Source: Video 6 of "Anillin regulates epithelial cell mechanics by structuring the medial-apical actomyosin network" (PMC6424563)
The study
The authors lower anillin with a morpholino (knockdown, KD) or overexpress it (OE) in the epithelium of gastrula-stage Xenopus laevis embryos, and test whether and how anillin affects the actomyosin cytoskeleton and the mechanics of cells and tissue, using live imaging, laser ablation and stiffness measurements.

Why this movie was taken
Extracellular ATP is used as a stimulus known from earlier work to make the embryo contract. Here it is viewed at the level of cells. Three panels side by side, labelled in the frames: control (left), anillin KD (middle), anillin OE (right). All show Lifeact-GFP, a probe for F-actin, in greyscale (brighter means more signal), by live confocal microscopy. ATP (500 µM) is added to the imaging chamber at time 0; the printed clock runs from -150 s to 510 s, about 15 s per distinct frame. Adding the solution can shift cells across the field. Scale bar 10 µm.

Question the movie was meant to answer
Does F-actin at the cell junctions and across the apical surface change after ATP is added, where and for how long, and does this depend on the level of anillin?

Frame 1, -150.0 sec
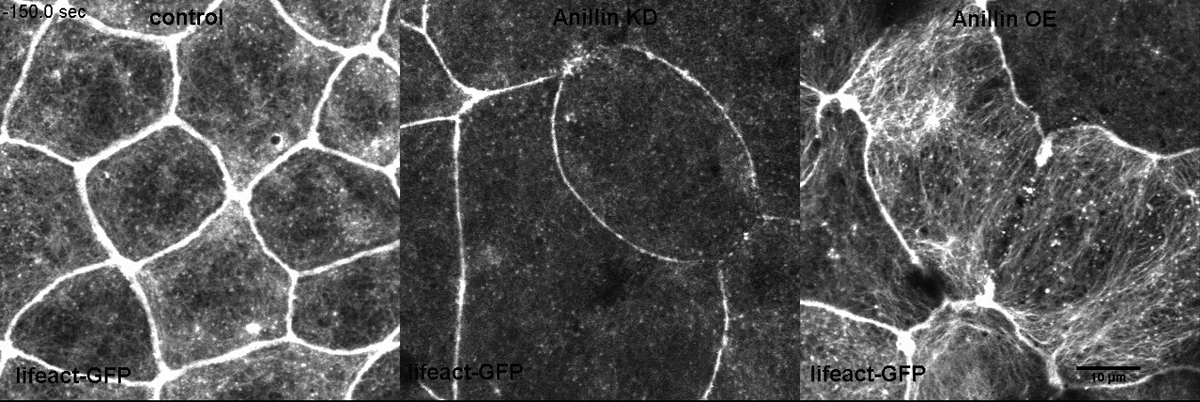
The surface epithelium of the gastrula is a sheet of cells held under tension by actomyosin. One pool of F-actin forms a belt along the cell-cell junctions; another spans the apical cortex between them. Anillin binds F-actin, myosin II and RhoA, so its level could set how contractile force is shared between these pools. Extracellular ATP, which probably acts through purinergic receptors, calcium and myosin activation, will ask each tissue to contract; these frames precede it and give the resting state.

Control cells rest with continuous, thick junctional F-actin that concentrates where cells meet, over a fine, punctate apical mesh. In the knockdown, the junctional belt is thinner, and around the rounded central cell it breaks into puncta near the vertices, suggesting weakly supported junctions; the apical cortex is sparse. The cells are also larger, perhaps because cytokinesis failed, as is known after anillin loss. Some overexpressing cells instead build long F-actin bundles across the apical surface, many reaching toward junctions and vertices, as if medial actin were bearing load across the cell. Neighbours lacking these arrays probably received less anillin. Lifeact brightness also varies with probe expression, so organization is the safer comparison between embryos.

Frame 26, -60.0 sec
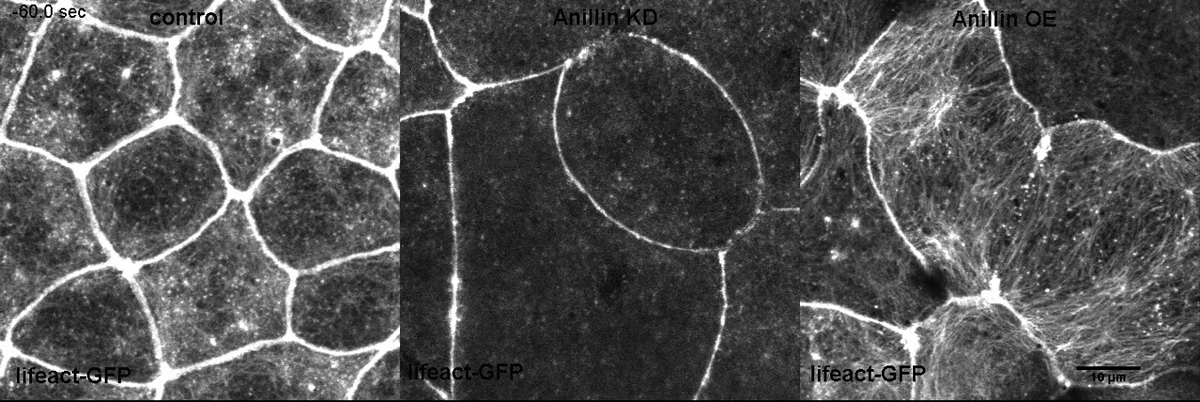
No ATP is present yet, so these changes show how the cortex turns over on its own and set the baseline for judging any response. In control cells, medial F-actin patches and puncta come and go over tens of seconds, becoming more punctate in some cells while neighbours dim. Junctions hold their position, so these asynchronous fluctuations, probably local RhoA-driven assembly and disassembly, do not deform the cells.

In the overexpressing cells, the dense medial tangle in the upper cell gradually thins while long bundles persist across the apex. The filaments are probably redistributing within a stable, load-bearing array. A row of puncta marking what looks like a border between two bundle-rich cells also fades.

The knockdown cortex stays sparse, without comparable medial patches. Its broken belt near the lower vertices of the rounded cell now looks more continuous, so the earlier gaps were not all fixed defects; junctional remodelling or a small focus shift could explain this.

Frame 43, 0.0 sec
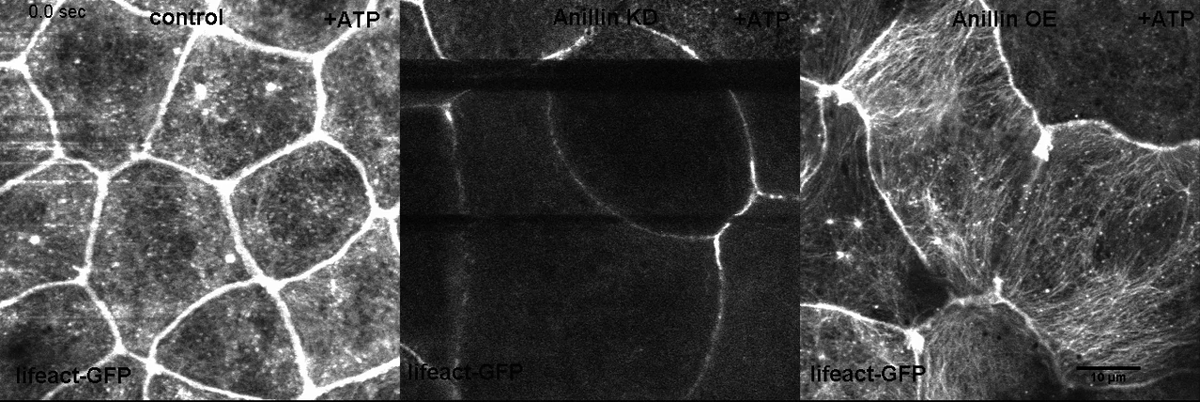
ATP has only just reached the embryos, and none of the tissues shows a clear contractile response yet. The control sheet has been carried sideways by roughly two scale-bar lengths, but it moved as a unit: the small central cell keeps its outline, its neighbours and its ring-like actin texture, and the two actin-rich spots in the cell beside it travel the same distance. Contraction would instead change cell areas and junction lengths, so the added fluid probably pushed the embryo.

The knockdown cells seem to lose both junctional and cortical F-actin, yet junctions near the rounded cell's lower vertices stay strong while others fade. That unevenness, with dark bands across the scan, fits tissue tilting out of focus better than actin disassembly.

The overexpressing cells hold their position and their apical bundles. Their border puncta, which I described as fading, were still visible just before ATP, so that was probably fluctuation. Any purinergic signalling has yet to appear as F-actin remodelling.

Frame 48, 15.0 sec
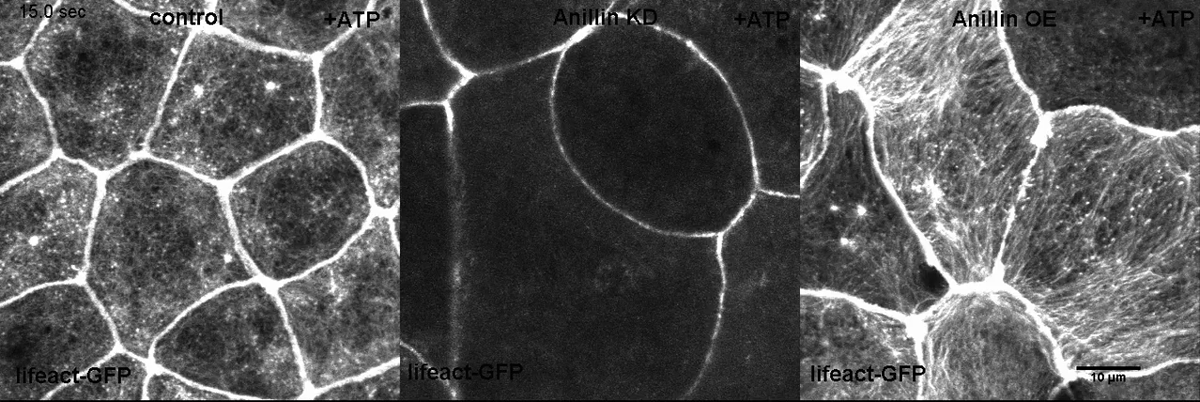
The tissues have now had about 15 s of ATP, and F-actin looks different mainly in the overexpressing cells. Their junctions appear thicker and continuous, especially at the vertices, while the long apical bundles persist. Early purinergic signalling could be driving RhoA and myosin activity and F-actin assembly there. However, the cells barely change outline, and the dark patch beside one junction shrinks as that junction's missing end appears, so the imaging plane probably also now cuts the junctions better. Only lasting accumulation would establish a response. The border puncta I read as fluctuating now lie along a continuous junction, so they were probably its partly sampled apical edge.

Knockdown junctions are visible again as thin, continuous belts around the rounded cell, which supports tissue tilt over actin loss; the medial cortex stays sparse. Control cells keep their vertices and areas, with no clear medial or junctional surge and no contraction yet.

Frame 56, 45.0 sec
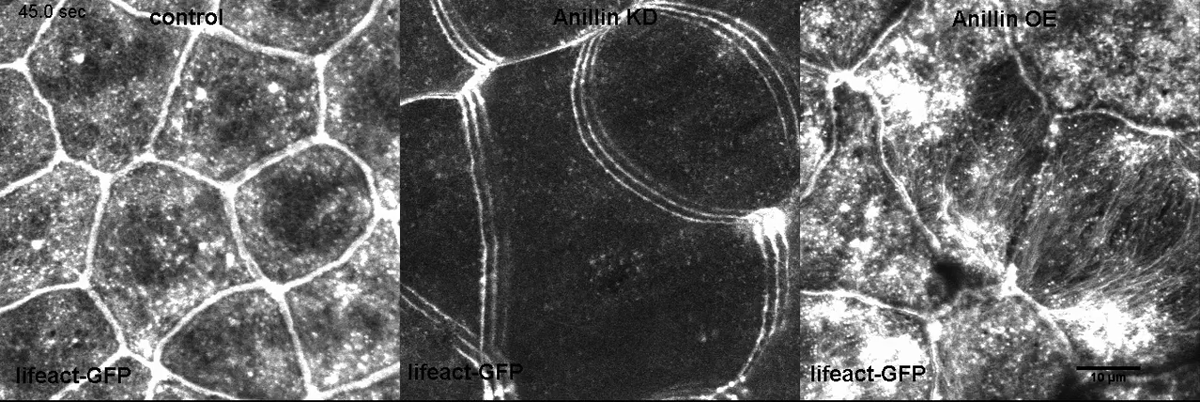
The tissues are now answering ATP, and the first strong response is medial-apical. Between 30 and 45 s, overexpressing cells abruptly fill much of their apical cortex with dense, granular F-actin patches. Even cells that lacked long bundles join in, while bundles persist in the right-hand cell. ATP probably raises calcium and RhoA activity, driving actin assembly and myosin activation, with extra anillin perhaps amplifying this. Junctions look thinner and the dark gap beside one vertex widens, so the junctional thickening I noted at 15 s was not a lasting response. Actin may be shifting to the medial pool, though a focus change could contribute.

Control cells gain more modest medial puncta and patches, with little change in outline, so actin assembly precedes obvious contraction.

Knockdown cells respond at a corner instead: the lower vertex of the rounded cell swells into a bright F-actin patch with a faint haze, while the medial cortex gains only sparse puncta. With little anillin, new actin may gather at vertices rather than spread across the apex. The parallel junction lines are probably repeated images of single junctions as the tissue moved during acquisition, so they do not show new actin cables; that overlap could exaggerate the vertex, but does not explain its haze.

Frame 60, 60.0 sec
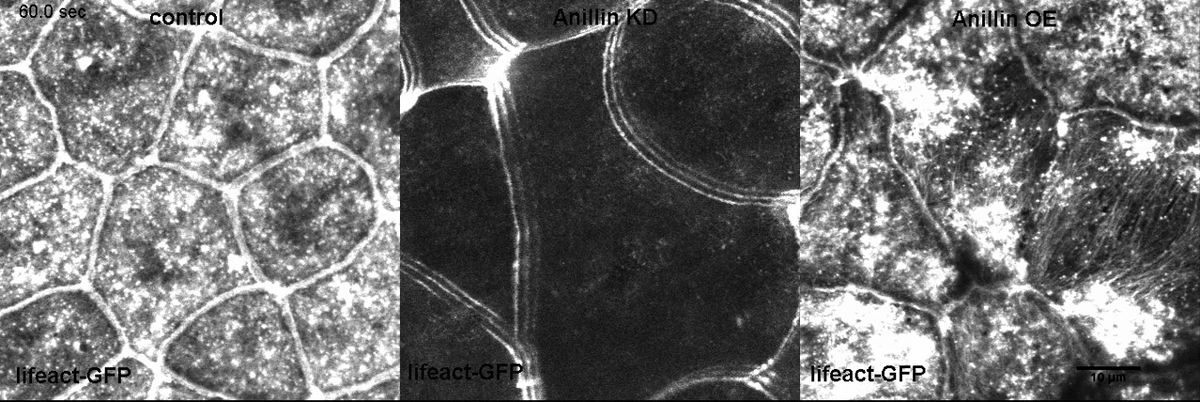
The medial-apical response to ATP is now spreading through the control tissue. Between 45 and 60 s, nearly every control cell fills its apical cortex with dense F-actin puncta and patches, while the small rounded cell on one side lags behind its neighbours. The cells keep their apical areas within a few percent, so they are building actin without yet visibly shrinking. Probably calcium- and RhoA-driven assembly runs ahead of shortening, or neighbours pulling equally hard hold one another in place. Control junctions stand out less, mostly because the cortex beside them has brightened.

The overexpressing cells, which surged earlier, keep their patches, and these now merge into broader dense areas. The right-hand cell retains long bundles beside the new granular actin, so the two arrays coexist. The dark gap at the vertex persists but changes shape, perhaps as the surface bends or is pulled.

Knockdown cells show no comparable medial surge: their few medial puncta have become fainter as the tissue drifts. Their upper vertex, however, now brightens with a surrounding haze, as the rounded cell's vertex did at 45 s. Low anillin may limit medial actin assembly while leaving a response at the corners, though tilt and weaker probe signal could hide some medial actin.

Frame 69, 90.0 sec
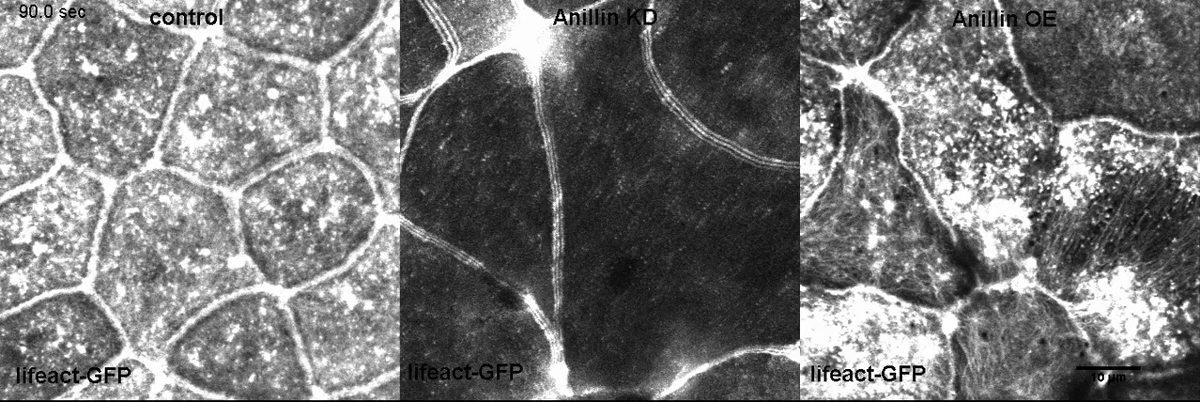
The medial F-actin surge proves transient and set cell by cell. In the overexpressing tissue, the first to respond, one cell beside the bundle-rich cell begins losing its granular patches by 75 s and has lost most of them by 90 s. Two others clear to reveal a fine filament mesh, while the large cell between them fills further with dense puncta. Each cell probably runs its own pulse of calcium and RhoA activity, then disassembles or reorganizes the new actin. Junctions around clearing cells stand out again, and one vertex brightens, perhaps as actin or tension shifts back to the belt.

Control cells are still in their surge: medial F-actin peaks at about 75 s, scattered puncta coarsen into larger clusters, as if myosin were gathering filaments, and the lagging rounded cell catches up. Apical areas have fallen by no more than about 2%.

Knockdown cells regain only a faint, streaky medial texture, so tilt had hidden some cortex, but still show no comparable medial surge. Their upper vertex goes on growing into an intensely bright patch with a wide haze, from local actin accumulation or tissue bending. A small dark spot is visible beside the left junction from 75 s, where the cortex may be dipping out of the plane. The repeated junction lines draw closer as drift slows, supporting a motion artefact.

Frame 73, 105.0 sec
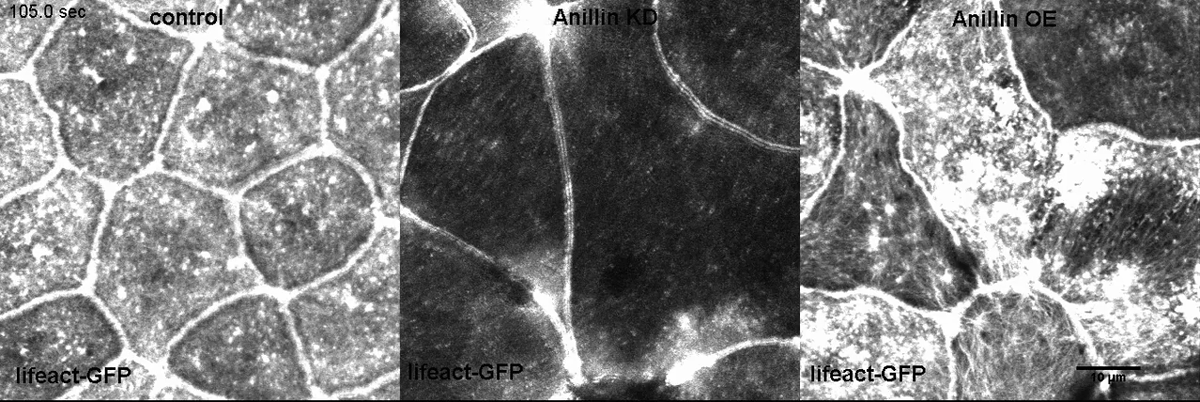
The knockdown's F-actin response now spreads from the vertices along junctions. Cloudy, granular actin appears beside the lower junctions and vertices, on both sides of the central junction, while the upper vertex stays bright. Most of the apical cortex remains sparse and close to its level before ATP. ATP signalling therefore probably still reaches actin, but with little anillin the new filaments may stay near the junctions rather than fill the medial cortex. These lower vertices have only recently drifted into view, so when their own response began is unknown, and bending could also lift cortex into focus there.

Control cells are leaving the clustered phase of their surge: many clusters shrink or disappear, leaving a smoother cortex that is still much brighter than before ATP, and junctions stand out again. Apical areas have begun to fall, by about 2-4% since 60 s, so contraction may be starting behind the actin pulse.

In the overexpressing tissue, the left cell dims further, but the large cell beside it now reaches its own peak, its apex almost filled with F-actin. Junctions and vertices thicken sharply in the same step, and the lower cell brightens into a filament mesh. Fine filaments in the large cell fan toward their shared vertices, perhaps as contractile load aligns them.

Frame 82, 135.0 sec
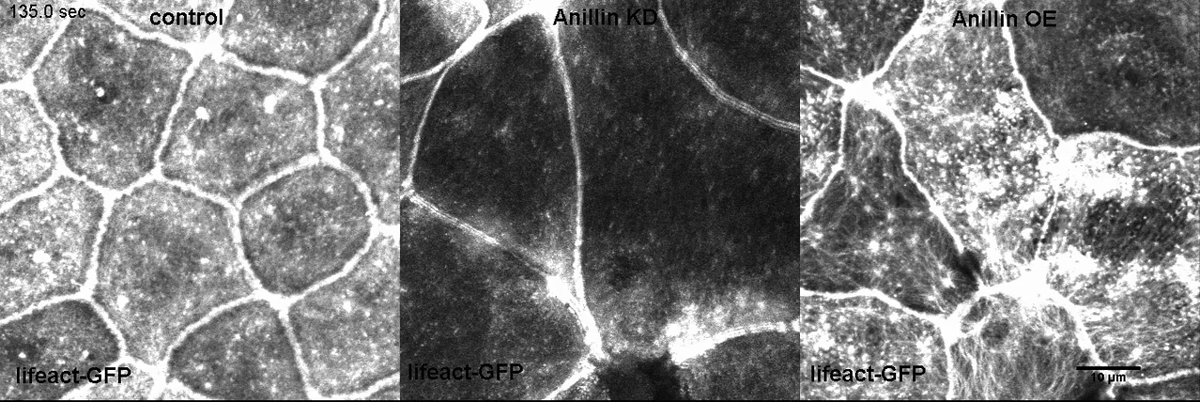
The responses to ATP are diverging: control cells now begin to shrink their apices, while the knockdown's junction-side response strengthens and pulls locally. Control cells lose most remaining medial puncta, apart from a few large clusters, yet the diffuse medial signal stays well above its resting level. The central rounded cell and its upper neighbour have lost about 6-8% of their apical area since 75 s. Their belts regain contrast and turn slightly wavy. Myosin is probably now shortening the network assembled during the surge.

Granular F-actin beside the knockdown's lower right junction brightens to about 120 s, then stays as a cloudy band, so I now favour real accumulation over bending alone. The two lower vertices draw about a third closer. A dark area between them, whose edge lay at the limit of the field from about 90 s, drifts fully into view. Local contraction is probably puckering the surface out of focus there, though I cannot exclude a gap or say when it opened. The spot beside the left junction is meanwhile covered by actin. The central junction resolves into one line, confirming the motion artefact.

In the overexpressing tissue, the large cell's patches thin to discrete puncta, exposing its border with the bundle-rich cell, where granular actin encroaches on the bundles. F-actin builds up strongly at the lower vertex, with longer filaments radiating from it, consistent with tension aligning the array.

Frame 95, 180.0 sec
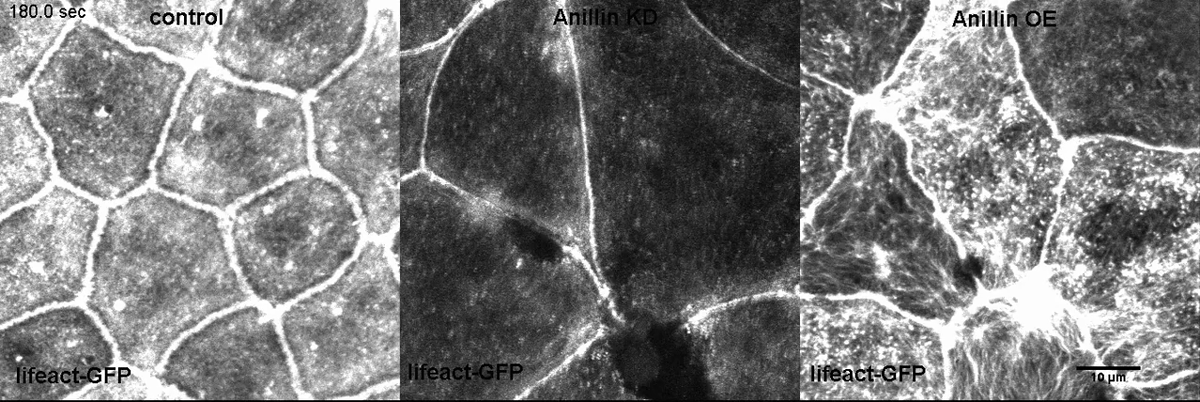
The control tissue is contracting while anillin-altered tissues keep remodelling F-actin. Between 135 and 180 s, control cells go on shrinking: the rounded cell and its upper neighbour are now about 12-14% smaller than at 75 s, and several of their junctions have shortened by about a tenth. Most puncta are gone but diffuse medial F-actin stays bright, so tension probably comes from the smoother network left by the surge.

In the knockdown, the cloud beside the lower right junction thins by 150 s as new ones form midway along the left junction and beside the upper central junction, then weaken by 180 s. Brief, local contractile pulses, probably RhoA-driven, may therefore be firing at different junctions. Between 165 and 180 s, the dark spot beside the left junction reopens abruptly as a larger, elongated area. The cortex there is probably being pulled inward out of focus, or tearing from its junction; the junction still spans it. The dark area at the vertices also spreads, and a faint, round body about 7 µm across lies inside it, perhaps a cell or cell fragment below the plane.

In the overexpressing tissue, the granular actin near the upper vertex of the bundle-rich cell fades by 150 s and its shared junction becomes continuous. The lower vertex becomes the dominant structure: a dense F-actin hub with filaments radiating into adjoining cells, suggesting sustained loading of that corner.

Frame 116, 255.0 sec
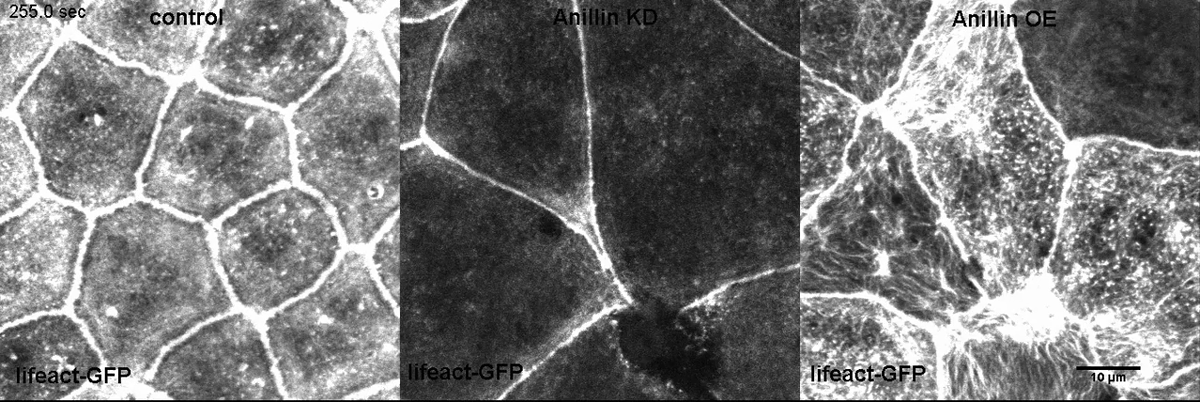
The control sheet nears the limit of its contraction while the knockdown surface recovers and the overexpressing cells keep a dense actin array. The control rounded cell has now lost about a fifth of its apical area since 75 s, and its upper neighbour about 15%. Shrinkage slows toward 255 s as the diffuse medial F-actin starts to dim, and one cell regains puncta.

In the knockdown, the F-actin cloud beside the left junction disperses by about 210 s. The neighbouring dark area then shrinks steadily to a small spot as cortex reappears, while the junction sharpens and thickens at its left vertex. That reversal favours a pucker relaxing over the tearing I considered, though rapid repair is possible. The larger dark area at the lower vertices persists around its faint round body, edged by puncta, so recovery is uneven. A wedge of actin remains where the left and central junctions meet, probably reinforcing that corner.

Overexpressing cells resolve more of their patches into discrete puncta, while bundles fan from the upper vertex. The lower cell's filaments run more parallel, away from the dense hub on its border, which hardly fades. This suggests sustained tension, yet the corners of the large cell stay almost equally far apart, so its bundles may be pulling against one another.

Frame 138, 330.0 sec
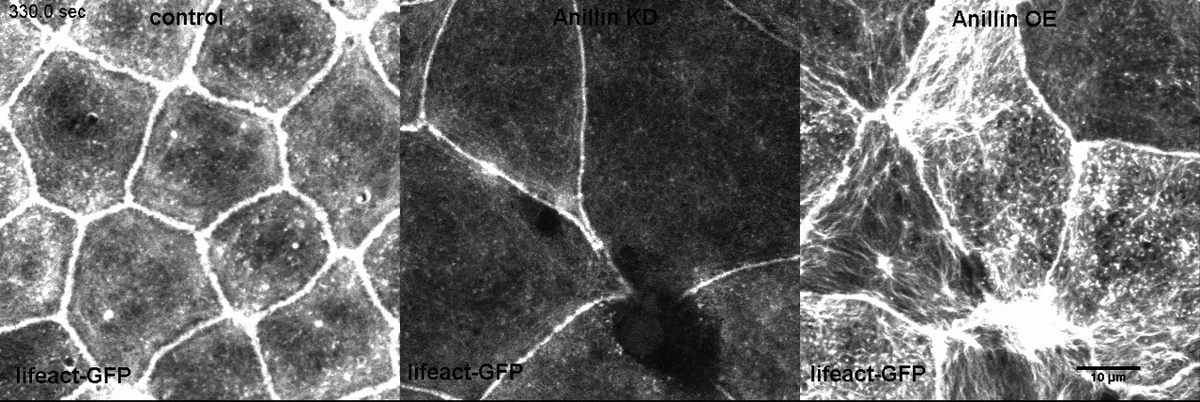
The knockdown's junctions are still unstable, while control cells hold their contracted shape. After 255 s the knockdown's small dark spot beside the left junction shrinks almost to nothing by 300 s, then reopens larger at 315 s. In that same step, the junction just above the lower vertices dims and the larger dark area spreads up along it. A renewed local contraction may have pulled the surface inward, but the medial texture sharpens simultaneously, so the plane probably also shifted. The recovery I described at 255 s may therefore have been partly focus drift, and local junction failure remains possible. F-actin haze around the left vertex peaks at about 270-285 s; by 315 s a focal accumulation lies midway along the left junction, consistent with another brief pulse.

In the overexpressing tissue, granular actin in the right-hand cell builds to about 270-300 s, then resolves into puncta and filaments. The large neighbour's puncta dim while bundles persist, probably sustaining tension.

Control cells lose most remaining elongated clusters, and their diffuse medial F-actin falls back much of the way toward its resting level. Their apical areas no longer shrink and do not yet recover much, so the contracted shape outlasts most of the actin that accompanied it.

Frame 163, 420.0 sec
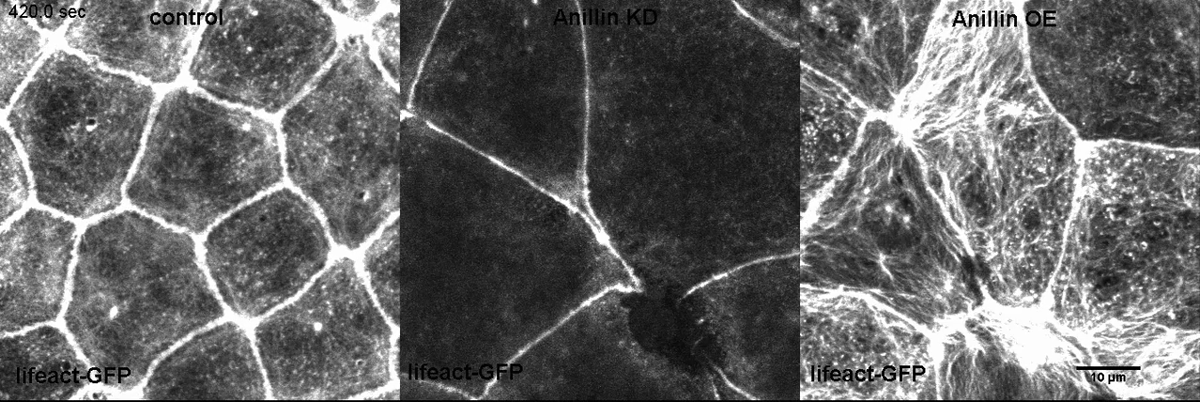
The anillin-altered tissues are coming out of their response in different ways: the knockdown restores its surface, while the overexpressing cells convert granular F-actin into filaments. In the knockdown, the dark spot beside the left junction closes by about 390 s, the junction above the lower vertices becomes continuous again, and the large dark area retreats from it. The same junctions reappearing intact favour relaxation of a pucker, or refocusing, over the junction failure I kept open at 330 s. The remaining dark area persists, so recovery is incomplete.

In the overexpressing tissue, granular actin in the right-hand cell first crowds along the junction with its large neighbour, until about 375 s. It then thins, leaving a clean junction flanked by fine filaments. Long filaments also lengthen across the neighbour, and others run out from the dense lower vertex. Myosin and excess anillin probably align and stabilize them under tension.

Control medial F-actin returns almost to its level before the surge by 420 s, with only small puncta and no second surge. The cells regain just 2-3% of their apical area, so the actin pulse has ended before the tissue has relaxed.

